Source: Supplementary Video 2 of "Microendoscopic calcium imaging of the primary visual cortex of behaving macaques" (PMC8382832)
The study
The authors test a miniature one-photon microscope with implanted 1 mm prism lenses in the primary visual cortex (V1) of awake, head-fixed Japanese macaques. An AAV vector carries the calcium indicator GCaMP6s under the CaMKIIα promoter; it brightens when calcium rises.

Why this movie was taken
It is an example recording session. The opening card reads "Monkey O, Left V1" (the supplement's legend names another monkey; the card and main text agree on Monkey O). The monkey fixates a central point while Gabor patches of six orientations are shown for 300 ms at one peripheral position, about 4 s between trials. Left panel: spatially filtered fluorescence. Right panel: Delta F/F0, the relative fluorescence change. The small box at the top, a black square on white, is not explained; it may mark the stimulus. The lens views cortex from the side, about 1 mm × 1 mm. Acquired at 6–10 frames per second, played at 4× speed. No clock or scale bar is visible in the supplied frames.

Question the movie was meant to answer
Does fluorescence in the field of view change over time, where, at what spatial scale, and with what relation, if any, to the visual stimulus?

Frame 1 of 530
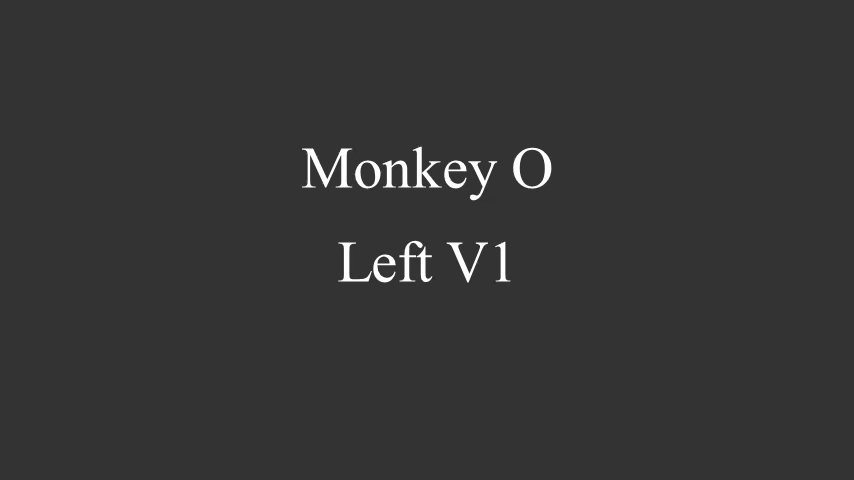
The system is the left primary visual cortex of an awake macaque, where neurons receive input relayed from the retina through the thalamus and represent the right half of the visual field. Many V1 neurons fire best to edges of one orientation at one small place in that field, and neurons stacked through the cortical depth tend to share that preference. When they spike, voltage-gated channels admit calcium, which binds GCaMP6s and brightens it. The CaMKIIα promoter biases expression toward excitatory neurons, mostly pyramidal cells. From other work, GCaMP6s rises over a few hundred milliseconds and decays over a second or so, so a 300 ms Gabor could leave a signal that outlasts it, while most of it should fade before the next trial about 4 s later.

The prism looks sideways into the tissue, so depth should lie within the view. One-photon light also collects blurred fluorescence from dendrites, axons and out-of-focus cells, so a local flash need not be a single soma. The experiment asks whether such signals follow the stimulus or arise on their own.

The cortex is not yet visible: this frame is only the card naming Monkey O, left V1, so its resting or active state cannot be judged.

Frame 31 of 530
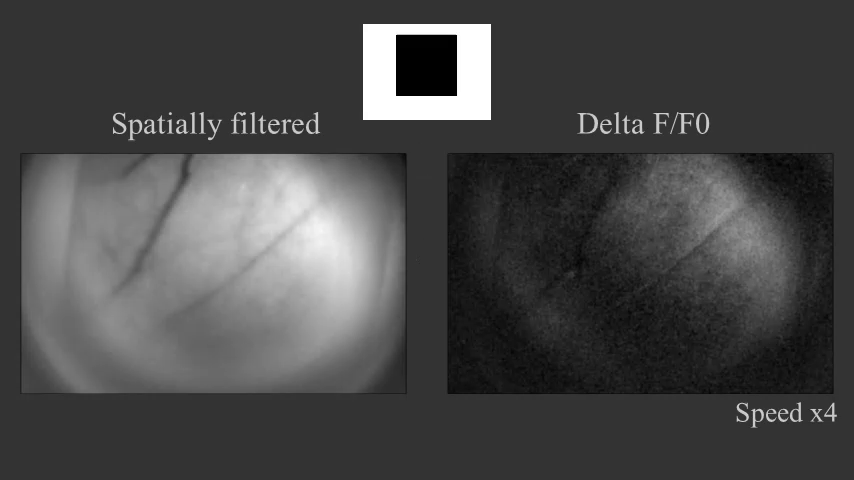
The cortex comes into view with a broad patch of raised Delta F/F0 rather than scattered active cells. The patch covers the more brightly fluorescent side of the tissue and spans much of the field. If it reflects calcium, many excitatory neurons and their dendrites and axons are probably contributing together, with one-photon light blurring their signals. No discrete soma stands out. A small shift of the brain relative to the lens could also raise this region, and one frame cannot show whether the signal is rising or falling.

Dark, oblique lines crossing the tissue are most likely blood vessels, where haemoglobin absorbs light and there are no neurons to carry GCaMP6s. Two run roughly parallel, so they may be vessels penetrating through the cortical depth. One also cuts through the Delta F/F0 patch, as expected if the vessel itself adds little calcium signal, though slight movement or a change in its diameter could contribute.

The black square is present, but its meaning is unknown, so this activity cannot yet be tied to a Gabor.

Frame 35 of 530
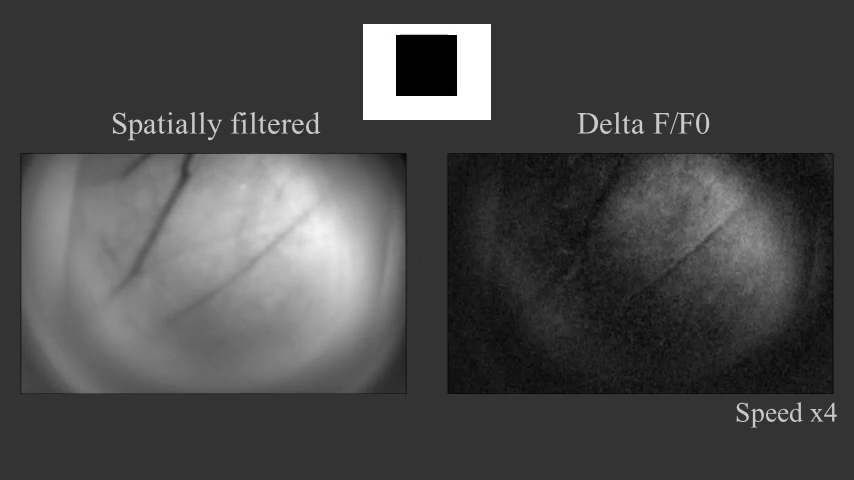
The cortex holds much the same broad rise in Delta F/F0, with no clear growth, spread or fading beyond the flicker between frames. If every acquired frame is kept, this interval lasts roughly half a second. GCaMP6s releases calcium slowly enough that continued firing across many neurons, or the tail of an earlier burst, could both look this steady. A slow baseline offset is also possible, so the plateau does not establish ongoing spiking.

The vessels give a clue to the faster component. Their dark lines in Delta F/F0 sharpen, fade and change in visible length from frame to frame, while the same vessels look nearly unchanged in the fluorescence view. Tiny brain movements, probably from pulse or breathing, would do this at high-contrast vessel edges, which strengthens the earlier caution about motion. Such jitter explains the edges more easily than the smooth, persistent patch. No single cell flashes, and the black square stays unchanged, so there is still no stimulus-linked response to read.

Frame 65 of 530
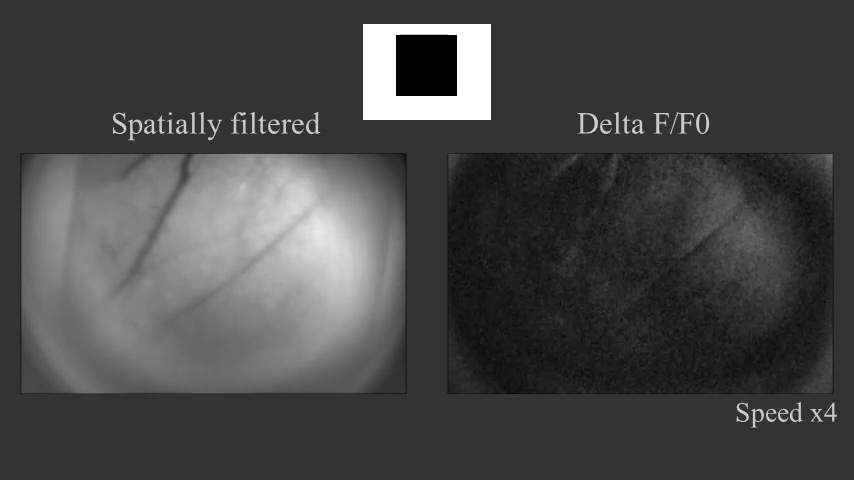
The cortex's broad Delta F/F0 rise now subsides, most clearly early in the interval and then more slowly, but unevenly. The part nearer the thicker vessel nearly fades into its surroundings, while a weaker patch persists around the thinner vessel on the more fluorescent side. If every acquired frame is kept, this took roughly 3–5 s. Waning population firing, with GCaMP6s clearing after it, would fit, and the slow tail would then suggest some continued spiking or background neuropil activity. A fixed baseline offset alone now looks unlikely.

The corners beyond the bright tissue rise as the patch falls, frame by frame in almost perfect opposition. That is what a spatial filter should produce when it subtracts a blurred average of the view, so the corners probably mirror the patch rather than report activity of their own. Part of the thicker vessel also changes from dark to bright in Delta F/F0; the same subtraction, a small displacement or altered blood absorption could all do that. Faint specks appear near the vessel ends, but none is a convincing active soma. The black square does not change, so the decline cannot be linked to a stimulus.

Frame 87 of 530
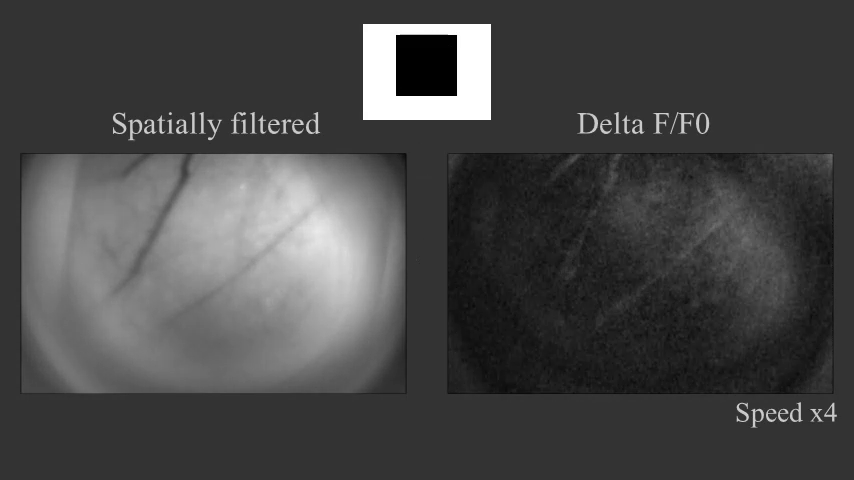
V1 now shows a change timed to a stimulus. A horizontal grating replaces the black square for five frames, so the box does appear to mark the stimulus, and the blank square means none is displayed. Delta F/F0 starts to climb in the grating's third frame and is near its peak between the vessels before the grating goes, about 0.3–0.7 s from its onset. The rise covers both sides of the thinner vessel, in a diffuse patch some 400–500 µm wide; the far side holds its peak a little longer, and both are well down 1–2 s later. This suits GCaMP6s following a brief volley: the grating probably drives many nearby excitatory neurons, whose somata and neuropil blur together under one-photon light. The jump is too quick for a blood-flow response to be its main cause.

As the patch passes its peak, one compact spot about 20 µm across brightens beyond the thinner vessel's deeper-looking end and fades within about a second. It lies clear of the larger vessels and has a calcium-like time course, so it could be a single soma.

A faint arc at the opposite rim brightens with the patch and the thicker vessel dips and recovers, so scattered light or the spatial filter probably copies some signal elsewhere. One trial cannot show orientation preference.

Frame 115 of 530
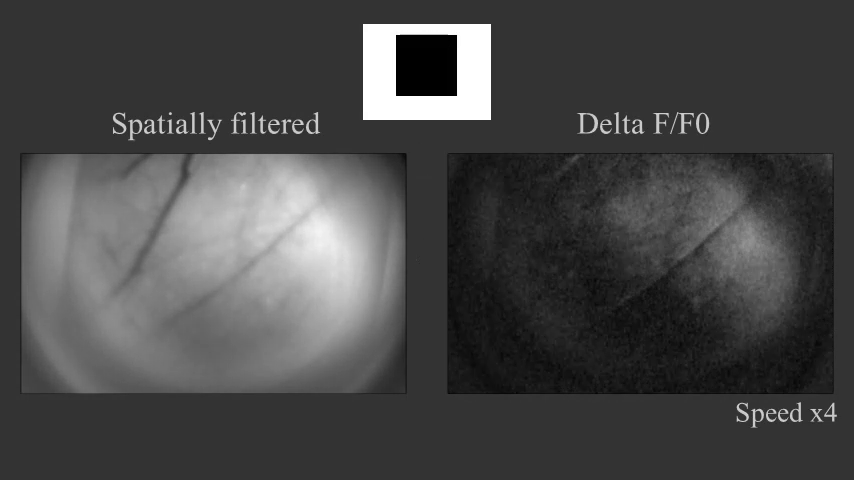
V1 responds again, this time to an oblique grating. The first response has faded to a weak residue before the grating appears. Delta F/F0 begins to rise in the grating's third frame and is near its peak about 0.3–0.5 s after onset, if every acquired frame is kept, both between the vessels and on the far side of the thinner vessel. It remains high after the grating is gone. A second rise that follows a stimulus at the same short delay strengthens the case for evoked firing, with slow GCaMP6s kinetics prolonging the signal.

The patch looks a little brighter between the vessels than after the horizontal grating, but it started from a higher residue; the added signal is about the same size and covers much the same ground. These pooled neurons therefore show no clear preference between the two orientations. The signal stays diffuse, with no clear soma.

The thinner vessel turns dark before the grating appears, so that change is not a response to it and probably reflects movement or blood. The rim arc brightens with the patch again; light scattered or reflected from active tissue could explain this, as could the spatial filter.

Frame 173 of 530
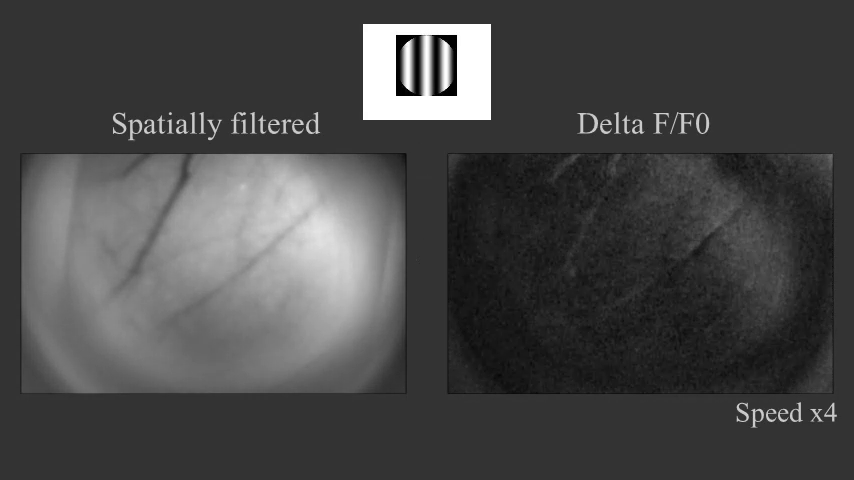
V1 quiets, answers a steeper oblique grating, then quiets again before a vertical one. The previous signal has already sunk close to its pre-stimulus level when the steeper grating appears. Delta F/F0 then jumps within three to four frames, about 0.3–0.7 s if every acquired frame is kept, on both sides of the thinner vessel and most strongly beyond it. Three gratings have now each raised the signal while still displayed, as expected of GCaMP6s reporting a visually driven volley in many pyramidal neurons.

The signal dips soon after the grating goes and then climbs again with nothing displayed, reaching a second peak about 1.3–2.2 s after onset. Calcium clearance alone cannot do that, so the neurons probably fired a second time; an eye movement, feedback or spontaneous activity could supply the drive, though the movie shows none of these.

The tissue between the vessels then fades first, while the far side of the thinner vessel stays bright longer and holds a residue. Local populations may stop firing at different times. About 36 frames separate this grating from the vertical one now on, in keeping with the stated spacing of about 4 s. As the patch fades the outer corners lighten in step, as before. The vertical grating shows no clear rise yet, but GCaMP6s may still be lagging.

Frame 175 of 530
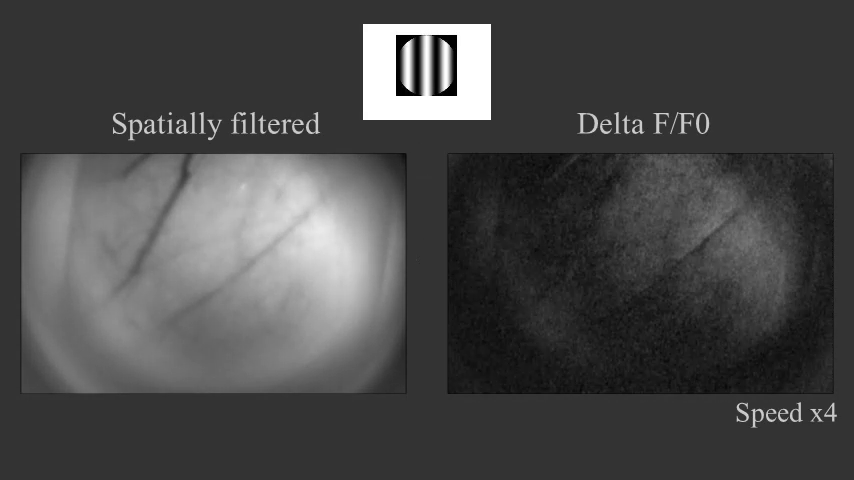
V1 now answers the vertical grating. Delta F/F0 climbs in each of the two frames after the last, about 0.2-0.3 s if every acquired frame is kept, while the grating is still on. The far side of the thinner vessel, which had kept a residue, strengthens, and the quieter tissue between the vessels fills in, gaining more than the far side does. That speed fits GCaMP6s reporting a fresh volley of spikes. A blood-flow response usually takes longer to develop, so it is an unlikely main cause.

Much the same territory has now risen with horizontal, oblique and vertical gratings. In macaque V1, preferred orientation cycles over less than a millimetre, so this blurred signal probably pools neurons with different preferences.

The thicker vessel loses its bright trace and the outer corners darken in exact step, while the opposite rim arc brightens again. So close a mirror is better explained by the spatial filter's subtraction and by scattered light than by tissue movement. No soma stands out.

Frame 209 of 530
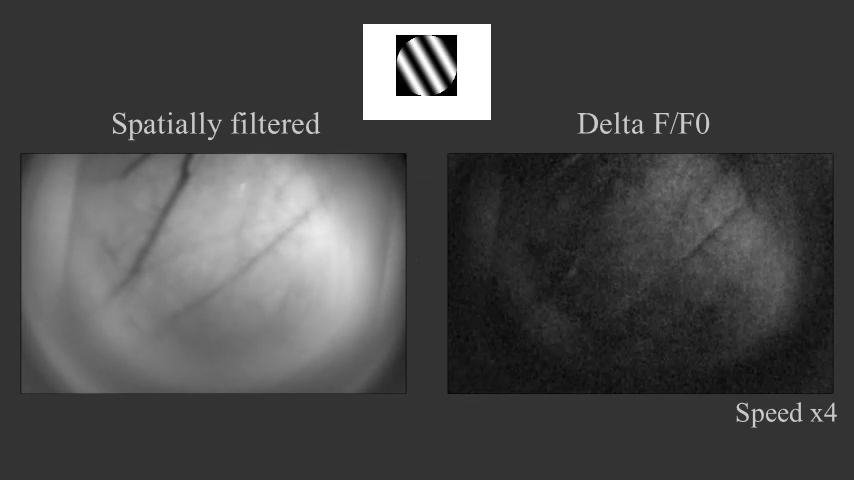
V1 completes a response cycle: the vertical-grating signal fades, then the population fires again for a steep oblique grating. Between the vessels most of the drop takes about 1–2 s, if every acquired frame is kept, close to what GCaMP6s clearance should give after a brief volley. Beyond the thinner vessel the signal comes down more slowly, partly recovers, and reaches its floor only about 2.5–4 s after the response, so some neurons there probably kept firing. Delta F/F0 then rises sharply in the last few frames, while the new grating is on, across much the same territory. This fifth rise after a fifth grating, about 33 frames after the last, makes chance coincidence unlikely and still shows no clear orientation preference.

The thicker vessel and outer corners brighten while the tissue is quiet, and they largely dim as it responds. Increased blood volume should darken vessels, so simple post-stimulus dilation does not explain the brightening. The spatial filter's subtraction is the likelier source, with movement or focus as alternatives. The small bright trace at that vessel's deeper-looking end follows its edge, so it is not convincingly a soma.

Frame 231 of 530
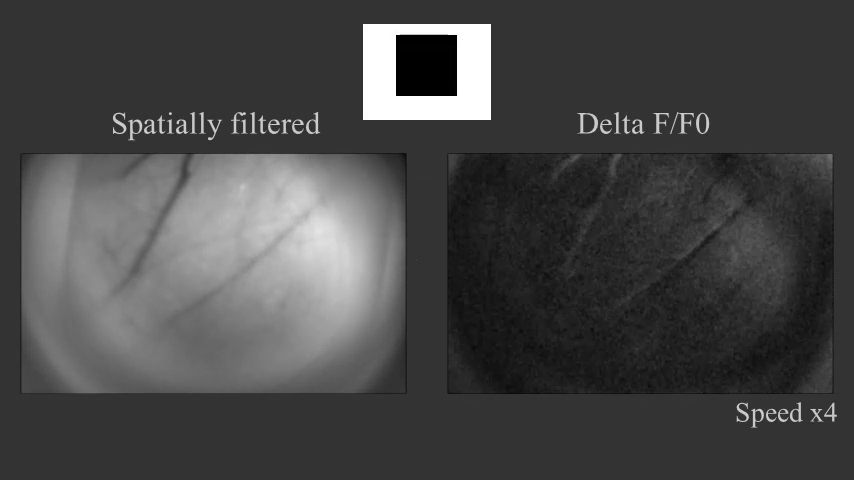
V1 quiets after the steep oblique grating, with no new stimulus on screen. Delta F/F0 has already fallen soon after the grating disappears, then sinks unevenly over roughly 2–4 s, if every acquired frame is kept. GCaMP6s clearing calcium after an evoked volley would fit the early drop. About 1.5–2.5 s after that grating appeared, the signal pauses and lifts slightly before falling further. Renewed weak firing could do this, but the thinner vessel makes an abrupt sideways shift of up to two or three micrometres at the same time, so movement probably contributes. The tissue between the vessels nearly returns to background, while a compact residue remains beyond the thinner vessel. Local neurons there may stay active longer, or more indicator may simply make their signal easier to see.

After the shift the thinner vessel keeps a bright line beside a dark one, as expected of a vessel about a micrometre off its baseline position. The thicker vessel brightens along its length without a clear dark partner, so focus, reduced blood absorption or the spatial filter may also contribute.

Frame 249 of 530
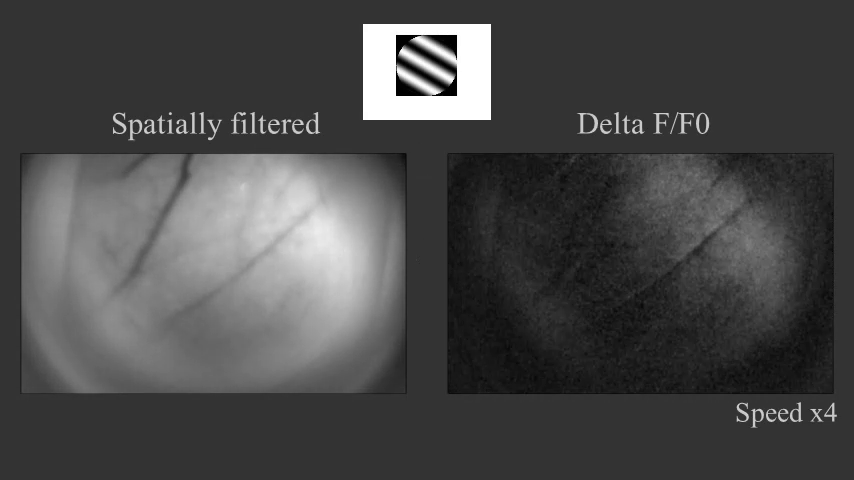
V1 rests, then fires again as a shallow oblique grating appears. Through the blank period Delta F/F0 stays low, with only the familiar residue beyond the thinner vessel. The grating is already on while the tissue is still quiet; within three frames, about 0.3-0.5 s if every frame is kept, the signal jumps both beyond that vessel and between the two vessels, most strongly toward their shallower-looking ends. That short lag suits visual drive recruiting many pyramidal neurons, followed by GCaMP6s binding the calcium. The sixth rise after a grating, completing one set of six orientations, again covers familiar territory, so orientation tuning remains unresolved, as do single somata.

The thicker vessel loses its bright trace and the corners darken in the same few frames, too abruptly for slow blood flow. Spatial filtering or baseline correction probably makes weakly changing regions look bright when neurons quiet and dark when they fire. The thinner vessel barely moves during the jump, which argues against a stimulus-locked movement.

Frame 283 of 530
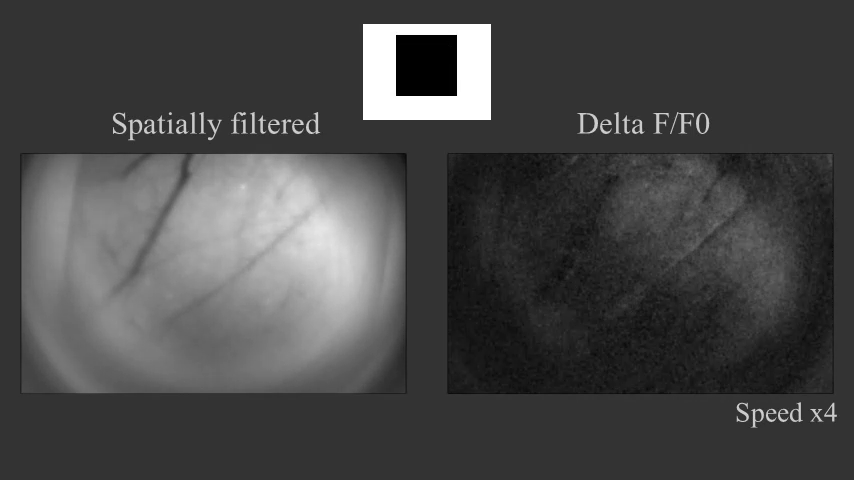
V1 quiets after the shallow oblique grating, then responds to a second horizontal one, the first repeat of an orientation here. Beyond the thinner vessel Delta F/F0 falls to its floor within roughly 1–2 s, if every acquired frame is kept, as expected for GCaMP6s after a brief volley. The tissue between the vessels behaves differently: it holds a plateau for about 2 s, dipping and partly recovering, before it fades. Its neurons probably kept firing after the grating had gone, so here the middle outlasts the far side.

The tissue is quiet in the horizontal grating's first two frames, starts to rise in its third and is close to its peak by its fifth, then stays high for the few frames after it goes. That is the same lag as in earlier trials. The new signal forms a rounded patch between the vessels, with another beyond the thinner vessel. The first horizontal trial raised the same ground, so its neurons may respond consistently to this orientation, but other orientations do so too. The patch is still broad, and no soma stands out. The thinner vessel is displaced by one or two micrometres during the plateau but settles back before the new response, so that displacement does not cause the rise.

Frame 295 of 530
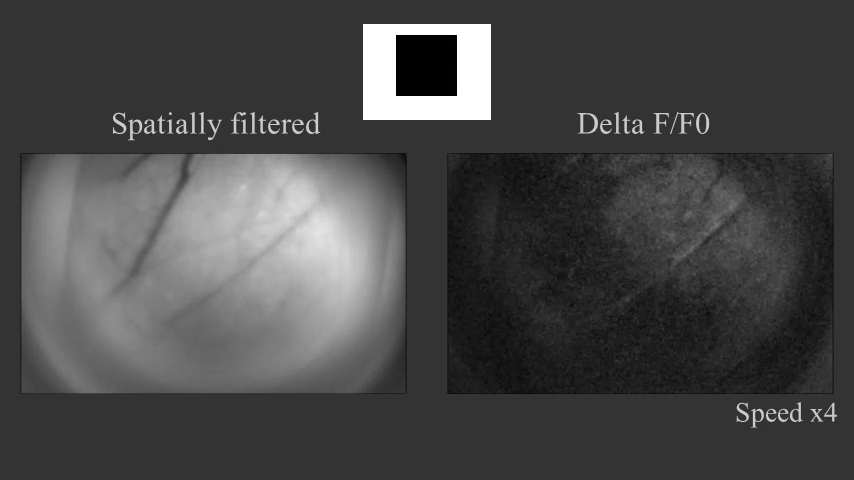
V1 quiets after the horizontal grating, but the tissue between the vessels then brightens again with nothing displayed. Its rounded patch fades first, within about 0.6–1 s if every acquired frame is kept, then regains nearly its full height over about four frames and is still raised at the end. GCaMP6s clearance alone cannot produce a second rise, so some of these excitatory neurons probably fired again, as they seem to have done after the steeper oblique grating earlier. Spontaneous activity, feedback from other areas or an eye movement could drive this; from other work, small fixational saccades suppress and then enhance V1 population activity [PMC7917487], but the movie shows neither gaze nor behaviour.

The tissue beyond the thinner vessel shows only a small, brief rebound, so the two territories do not always rise together. This supports local population activity rather than one uniform brightness change.

The thinner vessel's small shift is largest before the rebound and shrinks as the patch peaks, so displacement does not simply explain it. Two compact spots about 20 µm across stand out within the patch. One, at its edge toward the thicker vessel, brightens within a few frames and dims over about a second, as a single active cell would; the other lasts to the end of the interval. Both lie clear of the large vessels and may be somata.

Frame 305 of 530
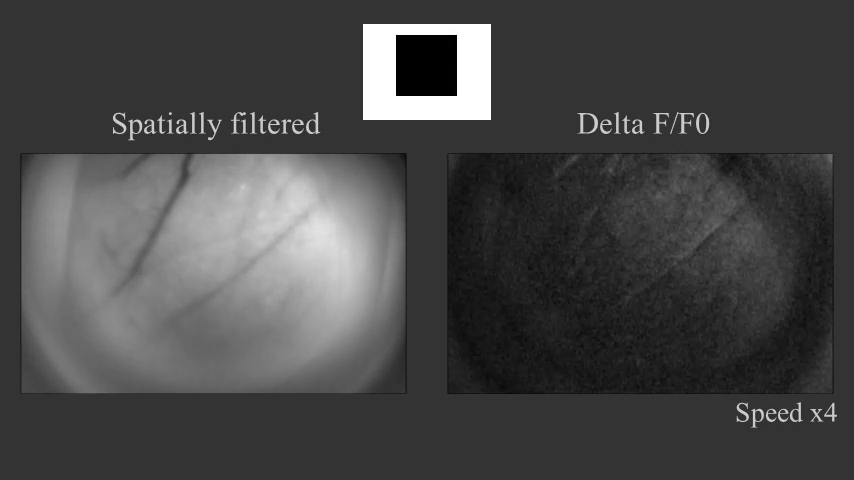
V1 stays weakly active through the blank period, with no new burst. The rebound between the vessels dims a little but does not collapse, and the tissue beyond the thinner vessel holds its signal, so by the end the two territories look more evenly matched. If every acquired frame is kept, this lasts about 1-1.7 s, long enough for GCaMP6s to clear much of the calcium from one short volley. Low ongoing firing in many pyramidal neurons and their neuropil probably keeps the signal up, though a slow baseline offset could too.

The thinner vessel's bright-and-dark pair varies and ends weaker, while the patch changes little, so vessel displacement alone does not set the patch's brightness. The thicker vessel shows intermittent bright streaks, and the corners lighten as in earlier quiet periods, so movement or correction still contributes. The spot within the patch stays in place for most of the interval and loses most of its contrast only at the end. Its cell-like size and its persistence while the vessel shift stays small make an active soma plausible, though it is too dim to be certain.

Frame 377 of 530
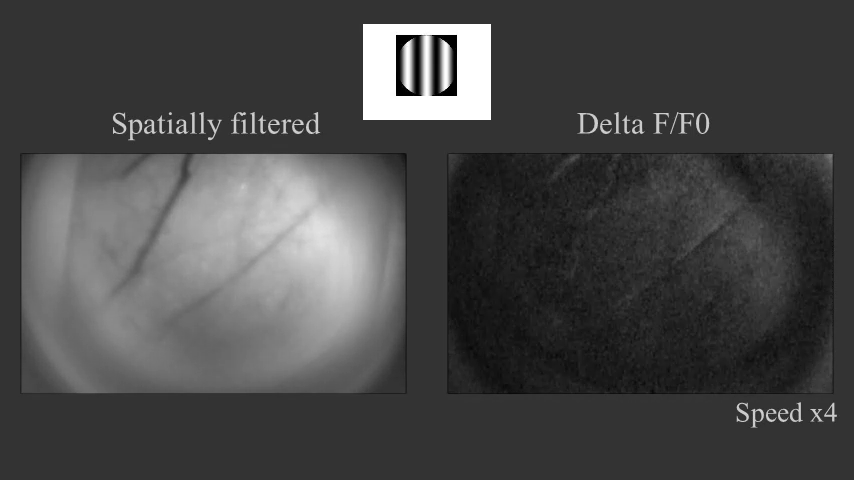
V1 runs two response cycles here, then meets a vertical grating it has not yet visibly answered. First an oblique grating raises both sides of the thinner vessel within four to five frames, about 0.4–0.8 s if every acquired frame is kept. This response is weaker between the vessels than the earlier one to the same orientation, and is back near baseline within about 1.5–2 s. A few frames later Delta F/F0 rises again over about five frames with nothing displayed and subsides. That brief, unprompted brightening covers much of the usual territory at perhaps half the evoked size, and the thinner vessel does not shift with it as the evoked patch would require, so the neurons probably fired spontaneously or with an eye movement.

A steeper oblique grating then raises the signal on both sides again, consistent with GCaMP6s following a volley across many pyramidal neurons. The far side dims somewhat earlier than the tissue between the vessels, which takes about 2 s to near background. Which side lasts longer has now differed between trials, so uneven indicator brightness alone cannot explain it, and local firing probably varies.

The rim arc brightens with each response, and the thicker vessel's bright streaks return in the quiet, so shared optical or correction effects still contribute. The small bright mark at its end follows the vessel and is no convincing soma.

